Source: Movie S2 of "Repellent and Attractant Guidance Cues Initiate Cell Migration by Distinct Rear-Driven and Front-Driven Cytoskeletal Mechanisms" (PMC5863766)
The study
The authors film live Dictyostelium discoideum amoebae in steep gradients of a chemoattractant (cAMP) or of its analog 8CPT-cAMP (8CPT), already reported to act as a repellent, and follow the cell margin and cytoskeleton as cells polarize.

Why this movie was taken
It is the 8CPT example from the basic description of cell margin movement. It shows an aggregation-competent AX2 cell, used as wild type. Cells were cooled on ice for 10 min to make them lose polarity, then warmed to room temperature on the microscope while 8CPT flowed from a micropipette. The source is beyond the top of the screen, out of view. Single grey DIC panel, with no fluorescence shown; the image is rotated, hence the black corners. The black lines, two at the top and one lower down, are fixed reference marks added by the authors for judging margin displacement. One frame per second, 106 s in total, played at 10 frames per second. No scale bar or clock in the frames.

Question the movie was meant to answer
When a cell meets a gradient of 8CPT, which parts of its margin move, in which direction, and when relative to one another?

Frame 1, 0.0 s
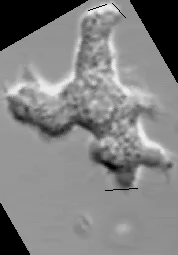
An aggregation-competent Dictyostelium amoeba moves by pushing out pseudopods where actin polymerizes under the membrane, and by retracting other margins where myosin II contracts the cortex. In this species, cAMP receptors acting through G proteins normally bias protrusion toward the source. Earlier work reported that 8CPT, acting through the same receptor, reverses that bias, apparently by inhibiting phospholipase C, so that the cell protrudes away from the source. The experiment asks how a cell that had lost its polarity in the cold builds a new axis: whether the margin facing the repellent withdraws first, the far margin advances first, or both start together.

At this moment the cell has no single front. It extends a broad arm toward the pipette, another to one side and shorter projections elsewhere, some with thin, filopodium-like tips. Granular cytoplasm fills the source-facing arm almost to its end, so organelles have flowed into it. The short projection facing away is smooth and granule-free, as expected of an actin-rich pseudopod that excludes organelles, though a bleb could look similar in DIC. The margins at both ends lie close to their reference marks. One still frame cannot show which are advancing, or whether the cell has already begun responding to 8CPT.

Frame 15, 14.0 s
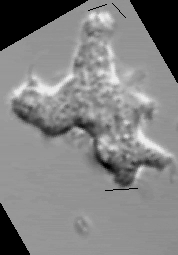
The cell has begun withdrawing the arm that faces the repellent, while its opposite margin has made no lasting advance. The source-facing tip touched its reference marks at the start. One corner of it draws back from about 4 to 5 s and the whole end follows by 10 to 14 s, so the broad, angled tip becomes narrower and rounder. The main body of the away-facing projection stays just short of its mark. From about 9 s, however, a very faint, rounded, granule-free lobe appears beside that tip and reaches past the level of the mark by 12 to 14 s. It is probably a very thin protrusion, or one lying off the focal plane. Withdrawal on the near side therefore still comes first, but the far side is not completely quiet.

Loss of actin polymerization at the source-facing tip, myosin II contraction of its cortex, or both could drive the withdrawal; DIC cannot separate them. The side arm also shortens slightly, so retraction is not confined to the source-facing end.

Granules now enter the formerly smoother away-facing projections without pushing their tips outward. Their organelle-excluding actin meshwork has probably loosened, although cytoplasm filling a bleb remains possible. A faint protrusion appears in the notch between the side arm and the lower body, too indistinct to call a new front.

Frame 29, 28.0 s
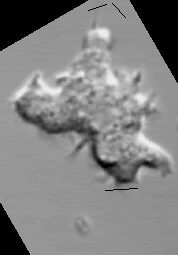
The cell keeps dismantling its source-facing arm, while its first small protrusion on the far side fails. The arm withdraws steadily from 14 to about 26 s, then barely moves. A thin strand stays where the tip had been, probably a retraction fibre still stuck to the glass.

Granules drain from the arm's end, leaving a smooth cap. Because that cap is retreating, it is unlikely to be an active pseudopod; it may be dense, contracting cortex from which cytoplasm has been squeezed. The displaced cytoplasm seems to be taken up by the arm's base and the cell body.

The faint, rounded lobe beside the away-facing tip shrinks from about 17 s and is drawn into the tip's corner by 22 to 24 s. The far side can thus put out a thin protrusion but does not yet sustain one. The tip itself becomes blunter and wider, and granules clear from it again, so the loosening suggested earlier did not last. It may be rebuilding an actin meshwork, though its edge sits slightly farther from its mark.

The faint protrusion in the notch resolves into a thin, filopodium-like spike, and another appears on the opposite flank. Neither is a new front.

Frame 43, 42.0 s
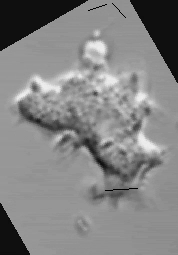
The cell now starts a lasting new front on the side away from the repellent, about 25 s after its source-facing arm began to withdraw. A very faint veil appears beneath the blunt far tip at about 30 s and already lies past the reference mark by 31 to 32 s. It widens by 36 to 39 s, then becomes darker and more extensive by 40 to 42 s, with a ragged, spiky edge. The granular cytoplasm stays behind the mark, so this is a thin, organelle-free extension. Its ragged outline fits actin-driven protrusion better than a smooth, pressure-driven bleb. Unlike the small lobe that failed here earlier, this one keeps spreading.

The source-facing arm resumes retracting from about 31 s after its pause, so the two processes now overlap. Its smooth end rounds into a knob on a narrowing neck, and a small bead remains on the trailing strand, probably membrane left on a retraction fibre. The knob could be a fluid-filled swelling behind a constricted neck, which makes the earlier idea of dense cortex less certain.

The neighbouring far-side projection and the side arm shorten slightly, while the notch spikes become a small fringe, perhaps a minor competing protrusion.

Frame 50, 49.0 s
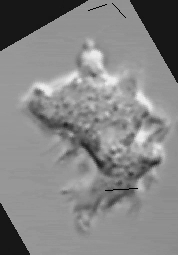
The cell is turning its far-side protrusion into a broad front while still withdrawing from the repellent. The thin veil fans out well beyond the mark, more sideways than straight ahead, and by 46 to 49 s its leading lobe reaches a small particle that had lain clear of the cell. Its ribbed, spiky edge supports actin-driven spreading over a bleb. From about 47 s a few granules enter the veil's base, so cytoplasm may be starting to follow, though the main granular mass has not advanced.

A second thin sheet starts at about 44 s and spreads through 49 s in the bay between two projections on the flank away from the side arm. New protrusion is therefore not confined to the far tip, and the two sheets may compete.

The source-facing knob and its bead draw closer to the body, and the side arm shortens clearly. Coordinated cortical contraction could be pushing cytoplasm toward the new front, but DIC cannot show myosin II or pressure.

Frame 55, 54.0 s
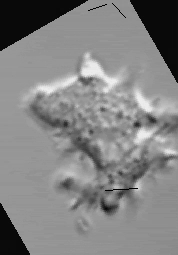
The cell now pushes on two sides while its source-facing remnant collapses into the body. The knob loses its neck within about 3 s and becomes a short, smooth cone. Granules stop sharply at its base, so either a fluid-filled swelling is emptying or a granule-free cortex is being drawn in.

On the far side, the thin veil becomes fewer, thicker lobes. A rounded lobe swells beyond the mark from about 50 s and a second thickens beside the veil from 52 s, while the leading lobe pulls back from the particle it had touched. The granular mass now approaches the mark, supporting the earlier hint that cytoplasm follows the protrusion. The rounded lobes could be actin-filled pseudopods or pressure-driven blebs.

The fastest advance is on the flank: the sheet and its bordering projections extend out of view by 53 to 54 s. This roughly sideways front probably competes with the far one, so the new axis is not settled.

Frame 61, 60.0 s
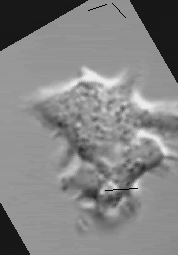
The cell has almost finished absorbing its source-facing arm and is building volume on the far side. The granule-free cone flattens between 54 and 60 s, leaving a low peak, while granules fill the margin beneath it. Withdrawal here is nearly complete.

Away from the repellent, the single rounded lobe becomes a wider cluster, advancing further beyond the mark. Its bright internal folds and blurred outer edge suggest ruffles or lobes lifted off the glass, perhaps a cup, though successive blebs remain possible. Dark granular material appears past the mark by 59 to 60 s, so cytoplasm is probably now entering this front. Beside it, the former veil thickens and joins the body as a smooth, granule-poor lobe.

On the flank, the lower projection swells into a rounded lobe with a thin spike still attached, as the upper one remains extended out of view. The sheet between them no longer forms a continuous front. The far side is gaining ground, but the flank still competes.

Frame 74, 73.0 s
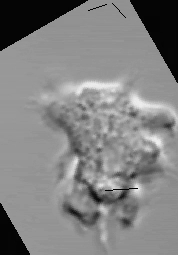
The cell is resolving its competition in favour of the side away from the repellent. The upper flank projection, which ran out of view, has drawn its tip back into view by 69 s, and the lower one shrinks slightly. The source-facing peak flattens mostly after 66 s, and the side arm shortens.

The far front advances by replacing protrusions. Between 60 and 66 s the cluster gives way to a thin sheet and a dark finger, and a bright ridge, probably a ruffle, runs out along the sheet to about 71 s, then swings toward its neighbour and thins. The smooth lobe beside it is meanwhile drawn in and fills with granules. From its place a rounded, clear lobe swells within about 2 s, by 71 s, and has widened by 73 s. Its shape suggests a bleb, but confined Dictyostelium cells typically form blebs in less than 1 s [PMC5051935]; this lobe takes longer and keeps widening, so a fast actin-filled pseudopod is also plausible. Actin-driven and pressure-driven protrusion may therefore coexist.

The granular mass now ends in a sharp, rounded border just past the mark that barely advances, so bulk cytoplasm still lags behind the leading edge.

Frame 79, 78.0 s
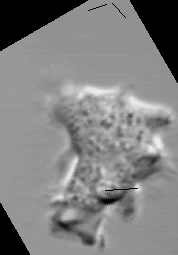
The cell now sends bulk cytoplasm into one far-side lobe, the one that swelled clear at about 71 s. Until 73 s a thin dark line across its base held granules back. At 74 s the first granules cross, and by 77 to 78 s they fill its base in a broad stream. Cytoplasm therefore no longer lags everywhere. The line was probably a cortex or dense actin layer that broke down locally. In other Dictyostelium cells the actin scar left behind a bleb likewise disappears within a few seconds [PMC5051935].

The thin sheet and its ridge, which reached farthest until about 71 s, collapse by 75 s. With them gone, the rounded border at the mark, which barely moves, probably becomes the cell's free margin between the lobe and the finger rather than an internal barrier.

The lobe keeps advancing, but its rounded edge becomes angular, with drawn-out corners and a short side spike from 76 s. This weakens the case for a purely pressure-driven bleb: actin polymerization probably drives its edge now, perhaps after a bleb start.

The dark finger nearby shortens, and the side arm and upper flank projection draw in. The source-facing margin also recedes slightly, so rear withdrawal and frontward flow now coincide.

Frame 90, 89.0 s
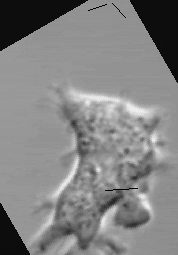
The cell now moves bulk cytoplasm well past its old far margin, becoming elongated along the gradient. Granules advance through the main far-side lobe from 80 s and nearly reach the end of a tapering tongue by 89 s. Ahead of them the edge splits by 82 to 84 s into clear, narrow prongs that leave the view, so the true leading edge can no longer be measured. This branched shape fits local actin polymerization better than a single bleb.

The dark crescent at the mark now has only clear substrate beyond it until about 84 s, which identifies it as the cell's free margin. It thins into an oblique ridge as a cleft deepens between the main lobe and its neighbour. That neighbour, the finger that had been shortening, reverses from about 84 s and swells by 89 s into a broad lobe with few granules. It is probably a reactivated pseudopod, though a bleb remains possible. The direction is set, but two lobes now share it. A thin, ruffled projection also spreads beyond the cleft from about 85 s.

The source-facing margin recedes and straightens as the side arm and upper flank projection shrink. Fine strands, probably retraction fibres, remain at the side arm's corner.

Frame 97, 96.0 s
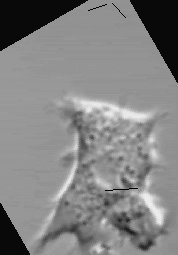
The cell is joining the bases of its two competing lobes as it extends away from the repellent, although their leading edges remain separate. Granules enter the second lobe from about 90 s and fill much of it by 94 s, while its clear leading rim advances and becomes ribbed and pointed, consistent with actin-driven protrusion. The cleft between the lobes narrows until 92 s and is nearly gone by 94 s, leaving a small bright gap. Cytoplasm probably spreads into the bay, although one lobe overlapping the other would look similar. The oblique ridge fades as the cleft closes, as expected if it was the cleft's edge.

Behind this front, a smooth, granule-free rounded area stands out clearly by 94 s. It is probably the nucleus, or else a contractile vacuole. A similar area can be followed on and off through earlier frames, first in the middle of the body and then progressively farther from the source, so it has probably been carried along with the cytoplasm.

The source-facing margin keeps receding, mainly at the side arm, while its opposite corner thins into a strand, probably a retraction fibre. Rear retraction and frontward flow therefore continue together.

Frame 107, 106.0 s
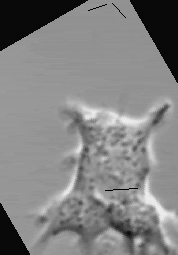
The cell ends the movie with most of its granular cytoplasm streaming away from the repellent. Granules fill the widened far side while the middle narrows, and the smooth rounded area slides forward until its rim passes the mark. It has been traceable on and off for most of the movie, which slightly favours the nucleus. That is not decisive, because single contractile vacuoles can last about 1 to 2 min in Dictyostelium placed in water [PMC7262877].

The front is not a single lobe: by 103 to 106 s, its granular edge is scalloped around a smooth, rounded bay. Faint texture inside the bay suggests a thin, granule-free sheet rather than bare substrate, but this is uncertain. Beside it, a smooth sideways extension seems to leave the view from about 97 to 99 s.

The source-facing margin recedes and becomes concave, but its corner strand thickens and lengthens from 101 s. A retraction fibre can lengthen as the body withdraws from its fixed end; here the tip itself moves outward and toward the source, so this is probably a small new projection, perhaps actin-driven. Repellent bias therefore does not silence that side completely. Overall, near-side withdrawal began roughly 25 s before the lasting far-side advance; afterwards they overlapped.

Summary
A Dictyostelium amoeba gains a direction by withdrawing some margins, probably through actin loss and myosin II contraction, and extending others, mainly by actin polymerization. Earlier work suggests that 8CPT reverses the usual receptor bias by inhibiting phospholipase C. This cell began with several projections and no single front. Its source-facing arm drew back from about 4 to 5 s, clearly by 9 to 14 s, rounded into a granule-free knob by 42 s and was nearly absorbed by 60 s. On the far side, a very faint lobe came and went between about 9 and 22 s; a lasting thin veil appeared at about 30 s, was past the mark by 31 to 32 s and spread strongly by 40 to 42 s. Flank protrusions competed at 44 to 60 s, then shrank. The far front repeatedly replaced its protrusions, and granular cytoplasm entered one lobe in bulk only from 74 to 78 s. By 106 s most granular cytoplasm had shifted away from the source, behind a still divided front, while the rear margin kept receding. DIC shows these shape changes, not the molecules driving them.

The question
The movie answers this partly: clearly for order and direction in this cell, but not for cause or generality. The source-facing margin moved first, away from 8CPT (from 4 to 5 s). The main far margin showed no lasting advance through 28 s, then extended away from the source, past its mark by 31 to 32 s. Withdrawal thus led lasting protrusion by roughly 25 s, and the two then overlapped. The faint, short-lived far-side lobe at 9 to 22 s shows that the far side was not wholly inactive, but it too followed the first withdrawal. The side arm also shortened and the flank protruded transiently (44 to 60 s), so movement was not confined to two poles. In the authors' companion movie, apparently the cAMP example, the order is opposite: the front passes its mark before the rear leaves its own. The time of 8CPT arrival is unseen, and this is one cell without a no-gradient control.

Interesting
1. The retracting arm ended in a smooth, granule-free knob on a neck (42 s), which collapsed at 49 to 54 s. It could be a fluid-filled swelling squeezed by contraction or a dense cortex; I am unsure. In the authors' companion 8CPT movie with an actin-filament reporter, a similar knob is about as bright as the cell body and dimmer than the far side, which argues mildly against dense actin there, although thickness also affects brightness. Imaging myosin II and F-actin reporters with a volume dye, and filming myosin II-null cells, would separate these.

2. A far-side lobe swelled clear within about 2 s (by 71 s), filled with granules from 74 s and then became angular. This may be a bleb start taken over by actin polymerization, although Dictyostelium blebs typically form in under 1 s [PMC5051935]. I am moderately confident of the sequence, less so of the mechanism. Fast F-actin and membrane imaging should show whether membrane detaches before actin returns.

3. A small projection grew at a source-facing corner from 101 s, its tip advancing as the margin beside it receded, so inhibition there may be incomplete or short-lived. The growth is visible, but the meaning is tentative. Imaging active Ras and F-actin while measuring the gradient with a co-released dye, with and without 8CPT, would test this.

